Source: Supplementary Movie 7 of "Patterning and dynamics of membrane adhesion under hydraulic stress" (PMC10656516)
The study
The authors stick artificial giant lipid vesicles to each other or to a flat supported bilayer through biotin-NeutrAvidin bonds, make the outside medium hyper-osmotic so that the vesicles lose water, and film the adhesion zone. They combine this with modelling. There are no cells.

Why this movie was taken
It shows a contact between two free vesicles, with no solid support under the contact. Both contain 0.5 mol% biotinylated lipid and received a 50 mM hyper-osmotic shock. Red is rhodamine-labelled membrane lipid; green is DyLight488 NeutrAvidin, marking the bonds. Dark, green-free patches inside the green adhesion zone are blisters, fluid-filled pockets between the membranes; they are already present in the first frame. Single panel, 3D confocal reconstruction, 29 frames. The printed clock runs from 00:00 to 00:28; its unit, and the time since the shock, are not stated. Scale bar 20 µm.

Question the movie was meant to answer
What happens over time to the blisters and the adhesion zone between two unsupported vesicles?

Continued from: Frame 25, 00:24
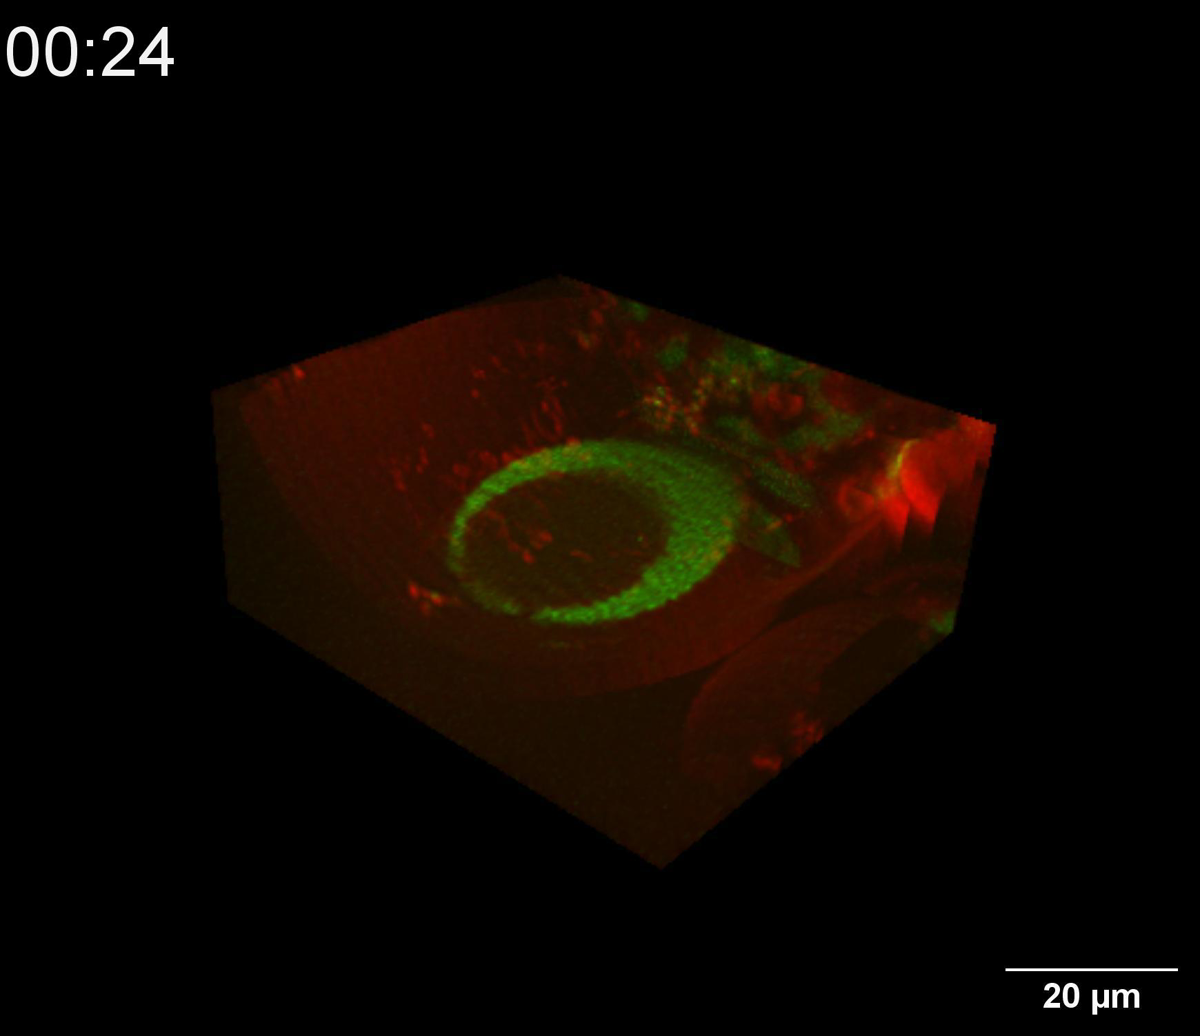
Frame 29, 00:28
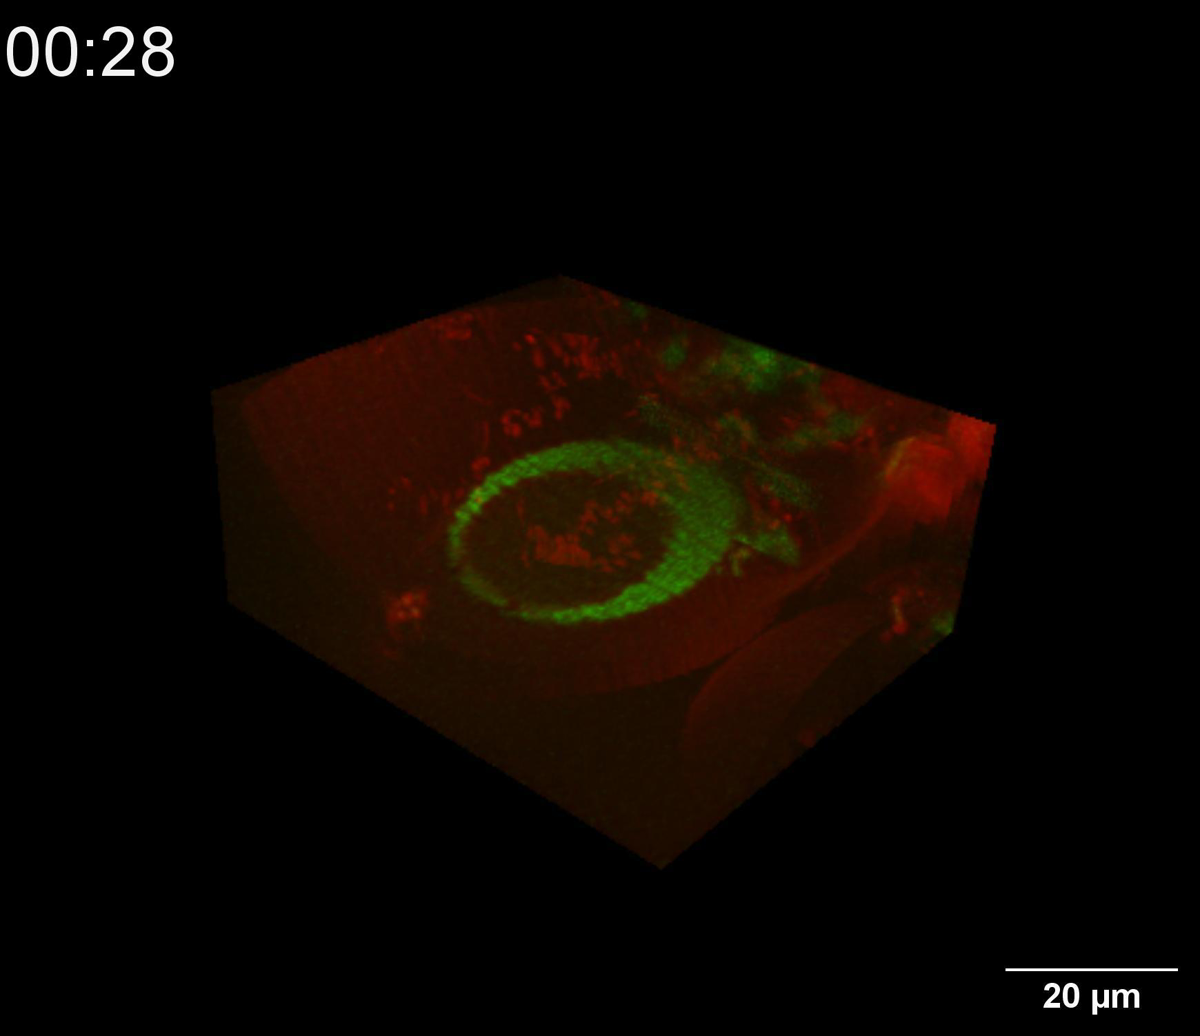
The contact ends the movie in the state it reached after the last merger: one blister about 25 µm across, enclosed by a NeutrAvidin crescent that is thick on the far-right side. Neither the pocket nor the contact outline changes clearly, and the forward slide I inferred earlier does not visibly continue. The gap recurs in the thin, dim front-to-near-left stretch, which could mark a real weak spot. However, in some frames its two ends overlap out of line and NeutrAvidin brightness steps across it, as expected where neighbouring slices meet, so an opening is not established. If it is open, fluid could leak and pressure balance alone need not explain the steady size; sparse bonds below detection could also keep it closed.

Rhodamine-rich threads and beads over the pocket rearrange every frame and are abundant by 00:28, while the crescent stays still. They are probably mobile tubes or fragments of excess membrane, though their depth is unclear.

Overall, about a dozen blisters coarsened into one without healing, while the contact around them contracted. Fluid, unsupported membranes probably allowed this by letting the bonds move aside.

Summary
Two giant vesicles are held together by a disc of NeutrAvidin bridges between fluid membranes. Hyper-osmotic medium draws water out of both vesicles. Where that water enters the bond-filled cleft faster than it drains, it probably parts the membranes into blisters. About a dozen interrupt the disc at 00:00. Until 00:12 about ten pockets move and change shape within the contact, with little clear merging. They then coarsen quickly, to nine at 00:13, seven by 00:14, four by 00:16 and one, about 25 µm across, by 00:17. Bonded strips probably rupture, shortening the costly bonded edge. The last pocket persists to 00:28 inside a NeutrAvidin crescent.

The contact contracts in two steps, from 38-40 µm wide to about 37 by 00:06, then to 35 during the mergers and 34 by the end. In projection it loses roughly 30% of its area. Total blister area stays near 300 µm², so the bonded area falls by about 40%. The bridges were therefore not simply carried aside: they either became denser or were partly lost.

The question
The blisters coarsen into one large, off-centre pocket that neither heals nor visibly drains by 00:28. The adhesion zone shrinks modestly and changes from a perforated disc into a crescent. The movie answers this clearly for the pattern: compare 00:00, 00:08, 00:16 and 00:20, with 00:28 showing persistence. It answers only partly for mechanism. No merger is resolved, pressure is not measured, and fast changes outrun the scan. Blister formation precedes the first frame, the clock unit is unknown, and only one contact is followed closely. Another movie of the study shows a contact on a supported bilayer: about 80 blisters appear within seconds, then most hold their positions for 100 s with little merging. That fits a role for the missing support, but bond density (0.2 against 0.5 mol%) and shock (100 against 50 mM) also differ, so the role remains an inference.

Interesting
1. Bonded area falls while blister area stays similar. Bridges may be compacted, unbound, or pulled out with lipid. I am fairly sure of the loss of area, but not of its cause. NeutrAvidin signal drops by more than half in the medium, on free membrane and in the contact behind, so general dimming is probably bleaching and hides any change in bond number. Bleach-corrected NeutrAvidin totals, with photobleaching recovery in the crescent, would separate these.

2. A gap recurs where the crescent is thinnest, from 00:17 at the near-left and moving toward the front by 00:24. It could be a leak that vents the pocket and limits its growth. I am fairly sure the stretch is thin, but unsure that it is open, because its ends can lie out of line as slices of a moving contact would. A soluble dye added outside should enter the pocket if it is.

3. The contact behind begins as a NeutrAvidin sheet with dark patches and ends as narrow NeutrAvidin bands and islands. Its blisters may have linked up into channels instead of one pocket, perhaps because its bonds move less. My confidence is low, as overlying material and reconstruction confuse it. Faster imaging of several contacts, with bond mobility measured in each, would test this.

